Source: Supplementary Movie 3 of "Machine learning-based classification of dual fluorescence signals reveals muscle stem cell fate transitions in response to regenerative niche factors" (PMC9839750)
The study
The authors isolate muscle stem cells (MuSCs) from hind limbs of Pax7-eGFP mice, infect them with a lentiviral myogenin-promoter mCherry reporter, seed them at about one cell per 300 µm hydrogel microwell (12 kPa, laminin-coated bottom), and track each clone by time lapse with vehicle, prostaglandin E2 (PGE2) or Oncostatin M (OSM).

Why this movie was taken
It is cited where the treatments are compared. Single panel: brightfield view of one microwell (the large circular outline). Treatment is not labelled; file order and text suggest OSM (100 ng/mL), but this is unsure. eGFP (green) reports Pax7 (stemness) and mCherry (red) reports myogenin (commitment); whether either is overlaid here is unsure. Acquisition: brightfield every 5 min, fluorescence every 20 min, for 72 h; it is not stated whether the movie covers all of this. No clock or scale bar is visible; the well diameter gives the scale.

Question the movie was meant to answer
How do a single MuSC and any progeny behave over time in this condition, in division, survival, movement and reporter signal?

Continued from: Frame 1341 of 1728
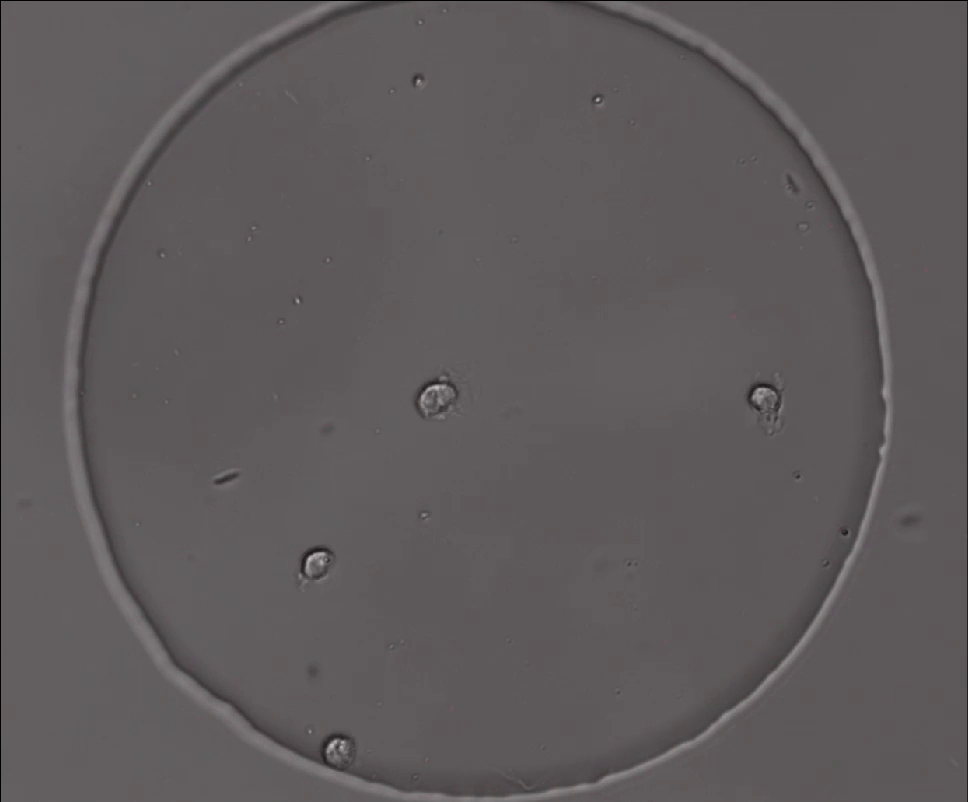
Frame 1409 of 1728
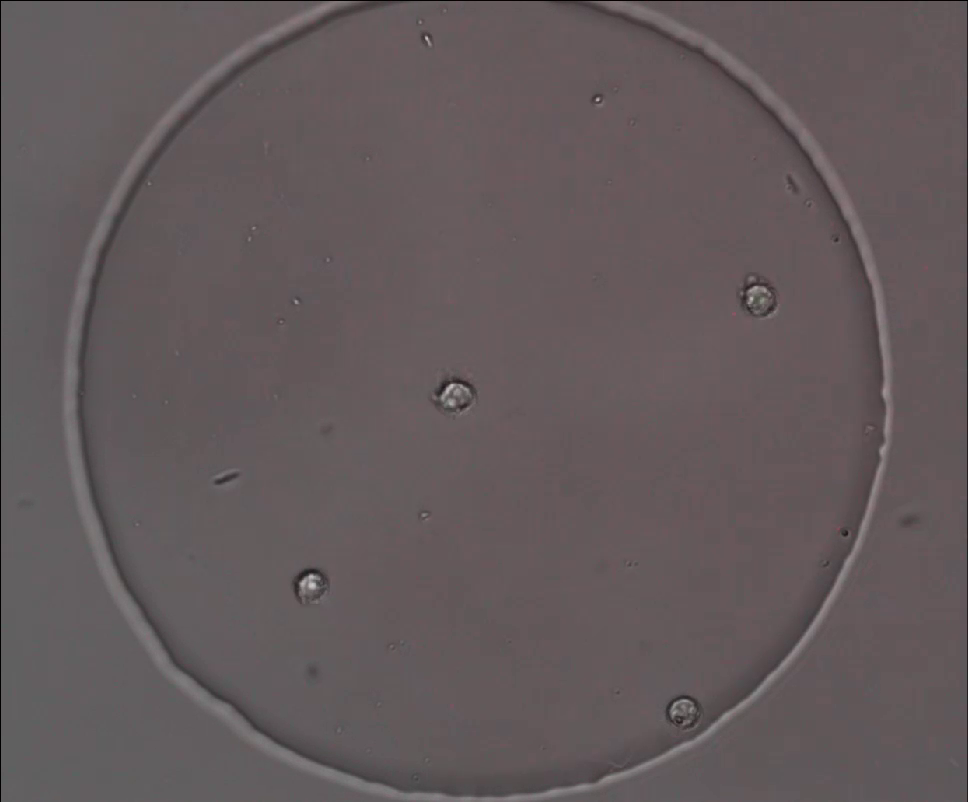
All four cells of the clone survive without dividing over about 2.8 h (reaching roughly 59 h), but they differ sharply in movement. The lowest cell backs up briefly, then follows the wall for about 115 µm at close to 1 µm/min, staying round with a knobbly edge. The wall probably guides it, combining contact guidance with bleb-driven motility. The cell nearest the opposite wall retracts its veil and shifts about 38 µm, with one reversal.

The central cell, on its floor patch, and the one below it end within 10 µm of where they began, despite repeatedly extending tapered processes and rounding up. Adhesions to laminin probably form and release without stable polarity, so shape change alone does not produce travel. All four are now rounded, but such cycling gives no reason to infer mitosis.

Pax7-eGFP recurs clearly in the cell nearest the opposite wall and partway through in the central cell, its sister; the other two show none clearly. Those two lie toward the side and bottom of the well, where the overlay haze is weakest, so position could explain their dimness as well as lower reporter levels. Myogenin-mCherry remains only diffuse haze, giving no evidence of commitment.

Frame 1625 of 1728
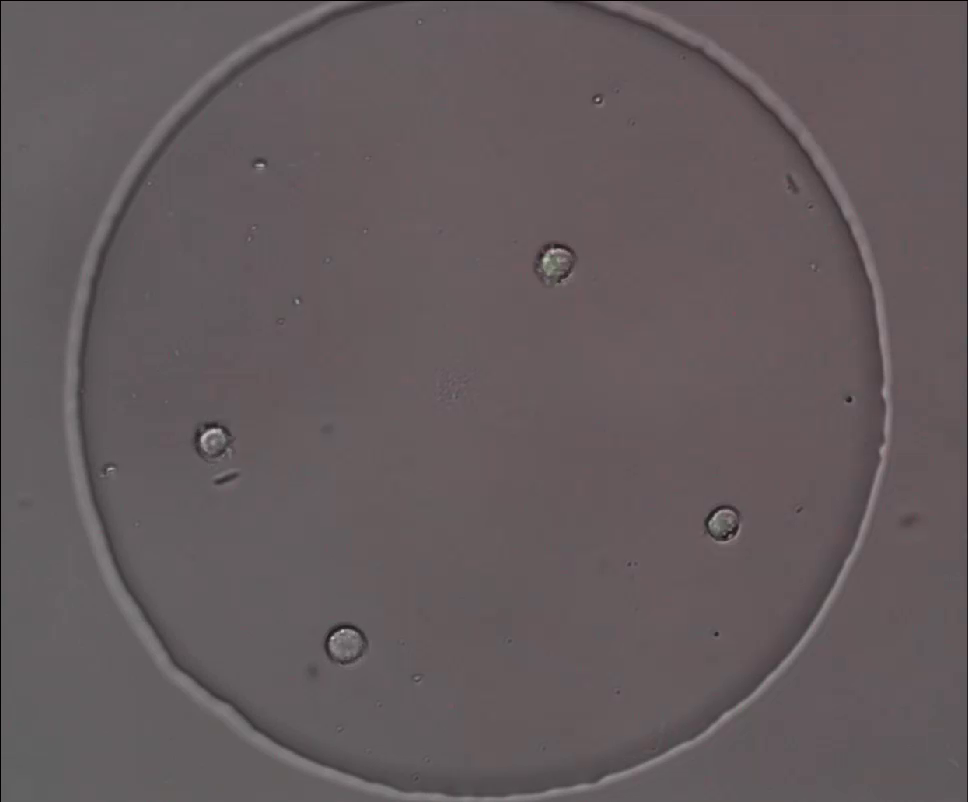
All four cells of the clone survive without dividing over about 9 h (to roughly 68 h), alternating gripping and crawling. About 19-20 h after their births, this is still shorter than the previous 27-28 h cycles, so it does not suggest arrest.

The central cell holds its site for a further 5.7 h, making some 10 h on the textured floor patch, then pulls away and travels about 90 µm toward the rod. The patch it uncovers looks much as it did before the cell came, so the cell did not make it; the long stay may mean stronger adhesion there. The cell nearest the opposite wall makes a net inward move of about 75 µm with one reversal. The lowest cell leaves the wall and briefly becomes spindle-shaped, as does the lower-left cell; both round up again. The latter is now smooth and about 15 µm across, probably from growth, though early mitotic rounding is possible.

Pax7-eGFP persists in the cell from the opposite wall. It becomes clear in the lowest cell once that cell has travelled to the side where the overlay haze is strong, and fades in the central cell as that cell moves to the dim side. Reporter brightness therefore follows position in cells of both lineages, so dim cells need not have lost Pax7. No localised myogenin-mCherry indicates commitment.

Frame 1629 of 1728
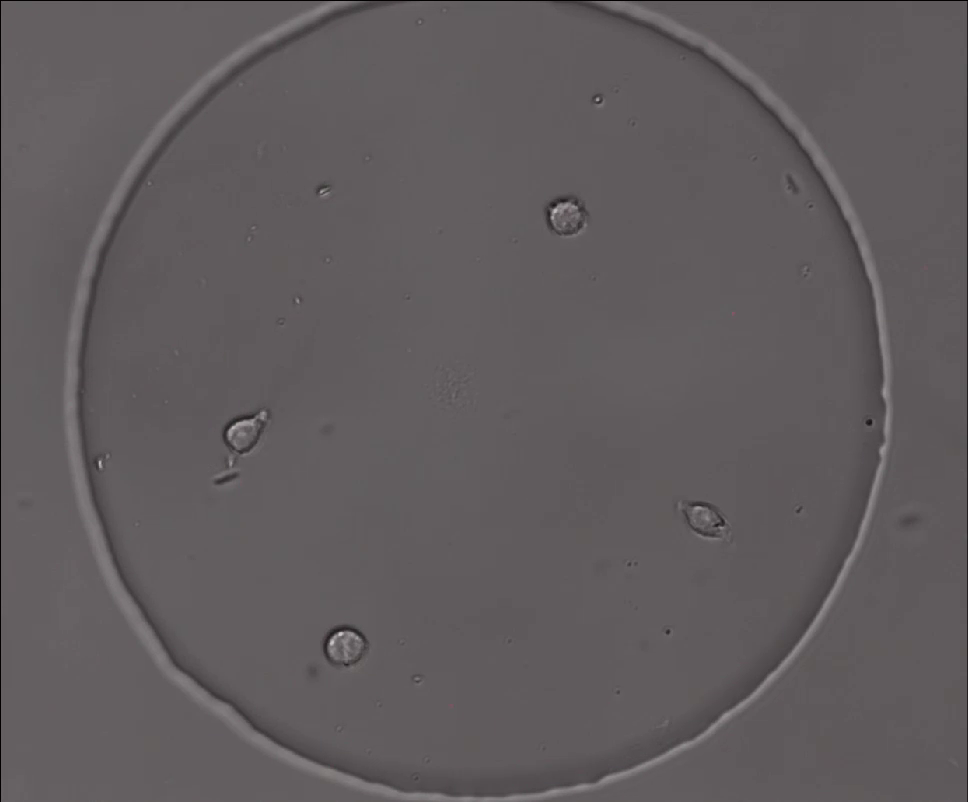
The lower-left cell may be entering its third division, while the other three members of the clone keep crawling. Over about 10 min, it stays almost in place, smooth, round and about 15 µm across, and a straight band now crosses its middle. That strengthens the earlier possibility of mitotic rounding, and the band could be chromosomes aligned at metaphase. No furrow is visible, so a passing change in texture or focus remains possible.

The cell that left the central floor patch pushes out fine filaments, then becomes a teardrop and moves about 11 µm, led by a blunt process and trailing a thin strand toward a rod-like particle. The cell across the well from it becomes a spindle within 10 min, probably as new laminin adhesions take tension. The uppermost cell travels about 18 µm while staying round and knobbly; loose specks also drift, so flow may contribute. Without the fluorescence overlay, neither Pax7-eGFP nor myogenin-mCherry can be judged.

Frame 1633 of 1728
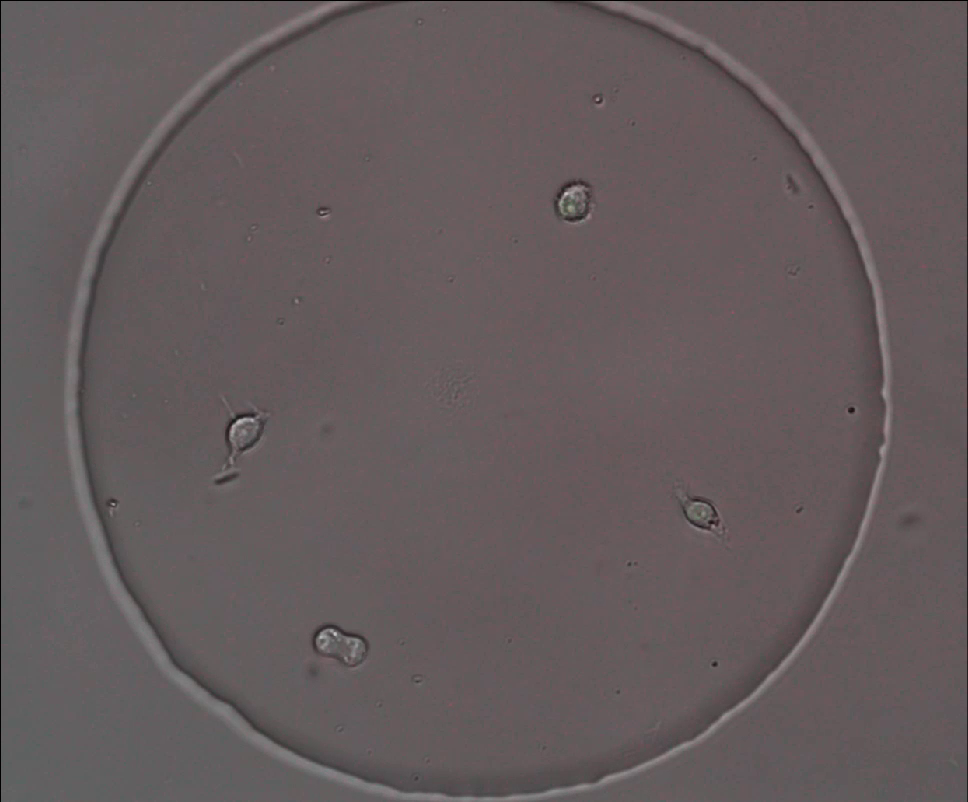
The lower-left cell is in cytokinesis, confirming the mitosis suspected in the last note and starting to take the clone from four cells to five. Within about 10 min, the round cell with a midline band elongates to about 21 µm and forms a waist between two similar lobes, each 11-12 µm wide. The waist forms roughly where the band lay, so the band was probably the metaphase plate; an actomyosin ring is probably now constricting between separated chromosomes. A broad bridge remains. This cycle took about 19 h, shorter than the earlier 27-28 h, so the lineage is not slowing, whatever the treatment.

The cell that left the central floor patch stays tethered near the rod and extends fine filaments, while the cell across the well lengthens its processes; neither body moves far. The uppermost drifts or crawls about 6 µm.

With the overlay back, Pax7-eGFP is visible in the uppermost cell and fainter in the spindle-shaped one, but unclear in the dividing cell, which lies where the haze is weak. No cell-wide myogenin-mCherry stands out above the haze.

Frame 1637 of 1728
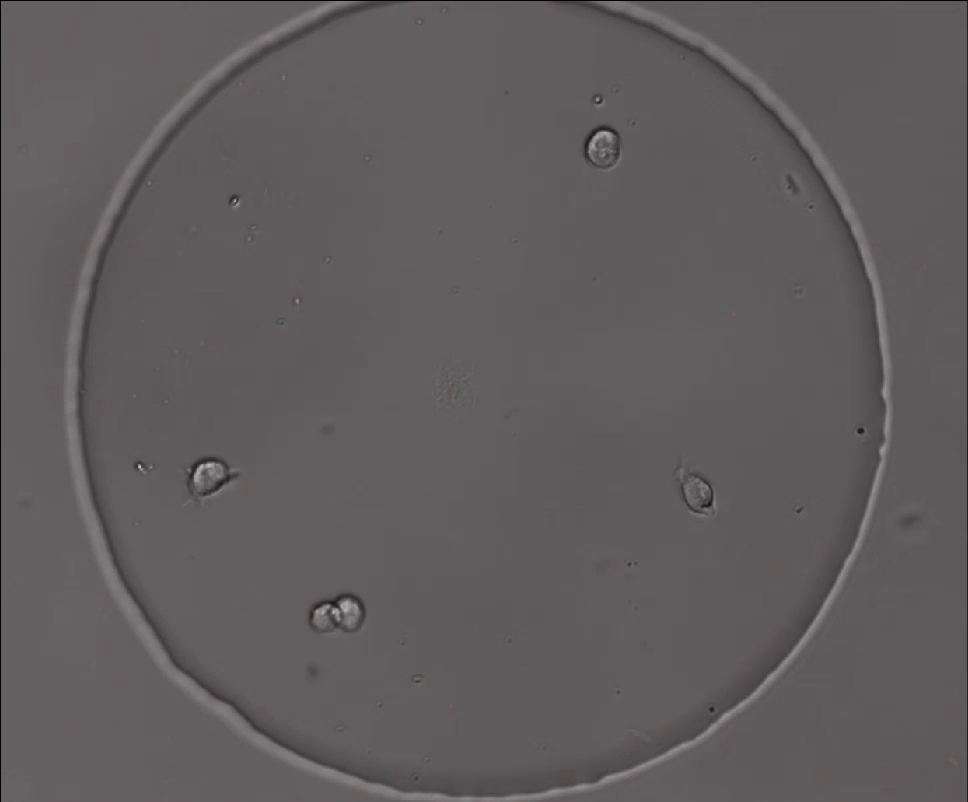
The lower-left cell has almost finished its third-round cytokinesis, taking the probable clone to five cells, though abscission cannot be confirmed. By the middle of this roughly 10 min interval (if the movie spans 72 h), the broad bridge has narrowed to a sharp cleft. The actomyosin ring has probably closed, and the daughters, each about 11-13 µm, now press together. Their shared axis swings by about 25-30° and the pair shifts some 12 µm, so they probably remain weakly attached to laminin, as earlier pairs did.

The tethered cell shortens its strand and moves about 21 µm to the rod, which now appears to lie against its edge. Contraction along that adhesive process could have pulled the body forward. The uppermost cell travels about 22 µm and loses its knobs, while the spindle-shaped cell draws in its processes. Loose specks also move, in several directions, so drift may contribute.

The fluorescence overlay is probably missing, so Pax7-eGFP and myogenin-mCherry in the new daughters cannot be judged.

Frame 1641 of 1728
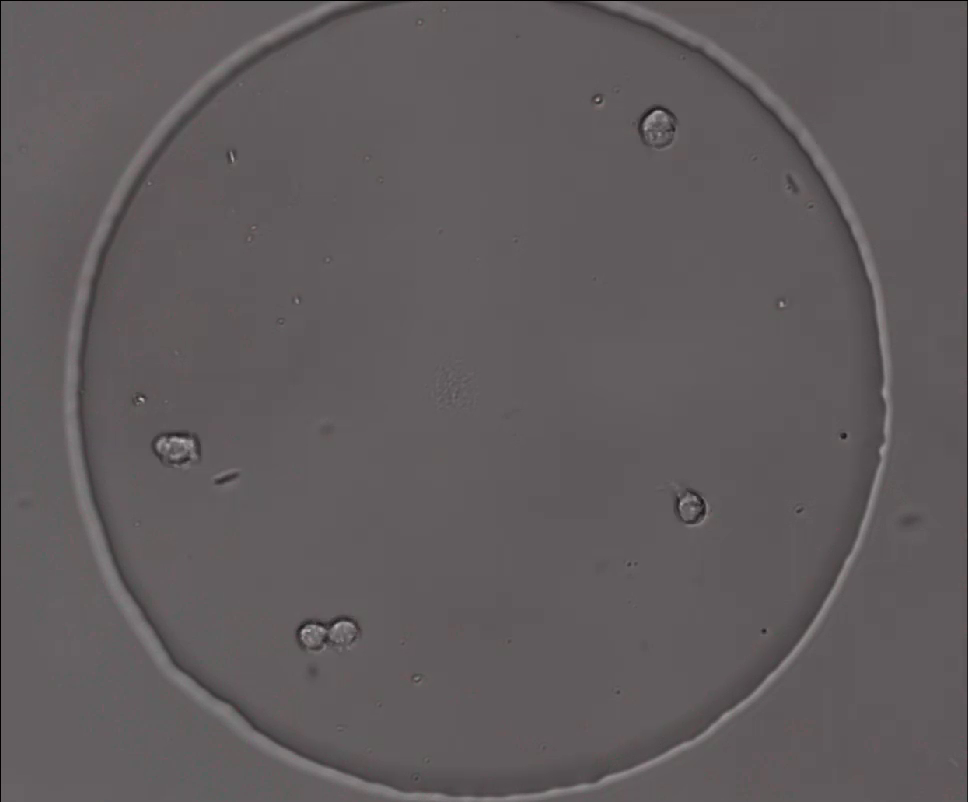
The newest sisters now hold each other by only a narrow contact, so cleavage looks complete, though abscission still cannot be confirmed. Over about 10 min, each first pushes a knobbly projection out on the same side, then draws it in and rounds up, and their centres move from roughly 9 to 12 µm apart. Cortical contraction probably narrows their contact as each cell rounds.

The cell beside the rod extends two opposed processes of about 13 µm within the first few minutes, then withdraws both, becomes knobbly and leaves the rod by a net 15 µm or so. The rod barely moves, so it is probably stuck to the floor and was a transient foothold. The former spindle rounds up, keeping a faint strand.

The uppermost cell travels about 22 µm while smooth and round, and a line now crosses its middle. It may be entering mitosis, but no furrow is visible.

Faint mCherry-channel haze suggests the overlay is back, yet no cell shows clear Pax7-eGFP or localised myogenin-mCherry; one weak frame does not show loss.

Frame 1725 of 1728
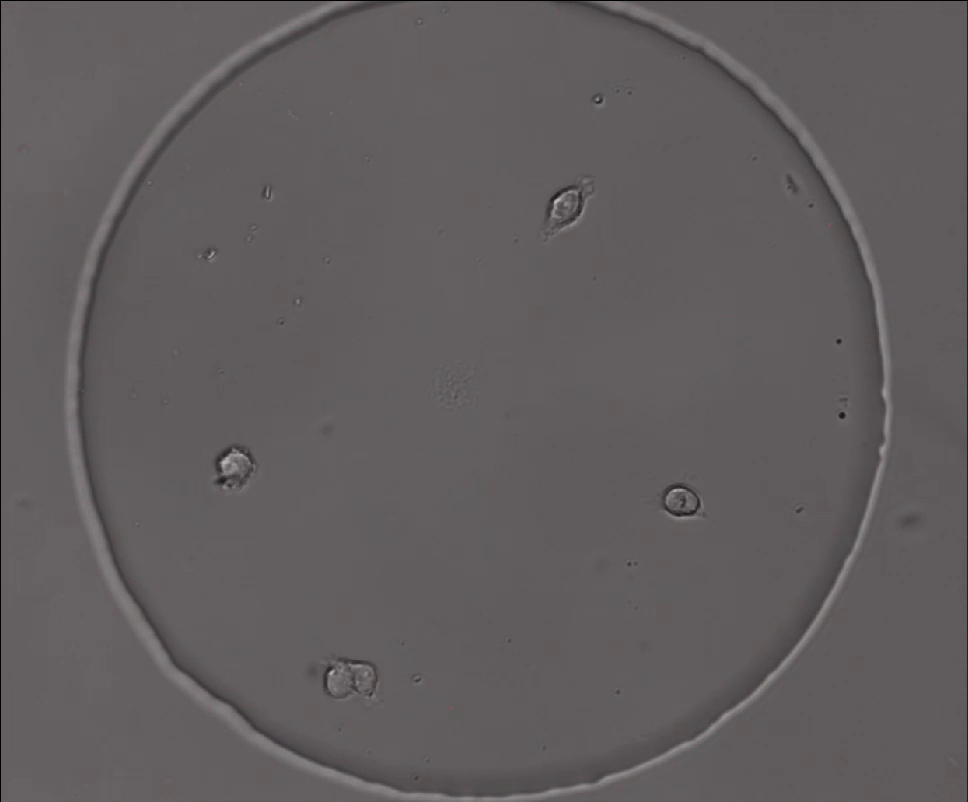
The clone ends as five living cells, with no further division or death over about 3.5 h (to roughly 72 h). The newest sisters stay joined: they stretch apart with opposed tapered processes, then repeatedly broaden and narrow their contact, ending pressed together. Cell-cell adhesion probably holds them, though an uncut bridge could too.

The uppermost cell was probably not entering mitosis: it reaches the wall, travels back inward and becomes spindle-shaped without dividing. The cell by the rod repeatedly reaches and leaves it, finishing apparently over it, so the rod may be a recurrent foothold. The cell across the well twice stretches into a spindle and rounds up, staying within about 20 µm, so adhesion turnover again brings little net travel.

The three undivided cells, some 23-24 h old, are not yet overdue. Pax7-eGFP is clear in the cell across the well about 30 min into the interval and fainter in the uppermost cell at about 70 h; it is not evident in the cell by the rod or the new sisters, which lie on the dim side. The mCherry-channel haze simply returns with each overlay at an unchanged level and extends beyond the well, so it is background, not myogenin commitment.

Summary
A MuSC freed from its niche leaves quiescence, grows, divides, and either keeps Pax7 or turns on myogenin. Fluorescence recurs every eighth frame; at the stated 20 min step the movie covers 72 h. The founder stays single but mobile until it divides at about 20.8 h. The sisters travel together, part at about 32 h, and divide at about 48.1 and 49.1 h, giving four cells. One of these, from the smaller sister, divides at about 68 h, leaving five living cells. Cycles last about 27, 28 and 19 h.

Between divisions the cells alternate between round, knobbly crawling and brief spindle shapes. Actomyosin contraction and short-lived laminin adhesion probably drive both. Pax7-eGFP appears intermittently, partly because the overlay itself comes and goes, and localised myogenin-mCherry is never evident. The textured patch under the central cell is present from frame 1, so no cell made it.

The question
The movie answers this well for one clone: one founder survives, moves and produces five cells by three rounds of division, the last in one cell only (frames 649, 1337, 1633, 1725). I saw no death among them. A second, non-spreading body entered at about 8.7 h and lifted off at about 54 h, while both lower-left sisters were in view, so it is not counted among the five.

Faint Pax7-eGFP supports retained stem identity, and nothing indicates commitment, although weak mCherry could be missed. Differences in Pax7-eGFP between cells cannot be read as lineage differences: the same cell brightens or fades as it crosses the well, and the overlay haze is uneven in the same direction.

The paper's two other movies, on the same frame schedule, expand much more: first divisions come within about 3 and 8 h and both end with dozens of cells. OSM is known to induce reversible cell-cycle exit in MuSCs [PMC5906564], so this slow clone fits OSM, but treatments are unlabelled, imaging may start at different delays, and three wells cannot prove an effect.

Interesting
First, cells linger at pre-existing surface features. One holds the central patch for about 10 h, then repeatedly visits the rod present since frame 1. These could be sites of stronger adhesion; confidence is low with one cell. Mapping laminin and stiffness, or patterning laminin spots, would test it. The unspread second body wandered at a similar pace, so some movement of round cells may be passive.

Second, the sisters became unequal in size. At about 36 h they measured roughly 16 and 13 µm; the larger divided first, but by only about 1 h, and the only third-round division came from the smaller sister's line. Size may therefore matter little for division timing. Confidence is moderate for size, low for any link. Volume and cell-cycle reporters across many clones would test it.

Third, sister contact lasts for different times: the first pair stayed joined for about 11 h, second-round pairs for 3-4 h, and the last pair was still joined after about 4 h. Cadherin adhesion or delayed abscission could explain this. Confidence is high that contact persists, low for cause. Midbody labelling and cadherin blocking would separate them.

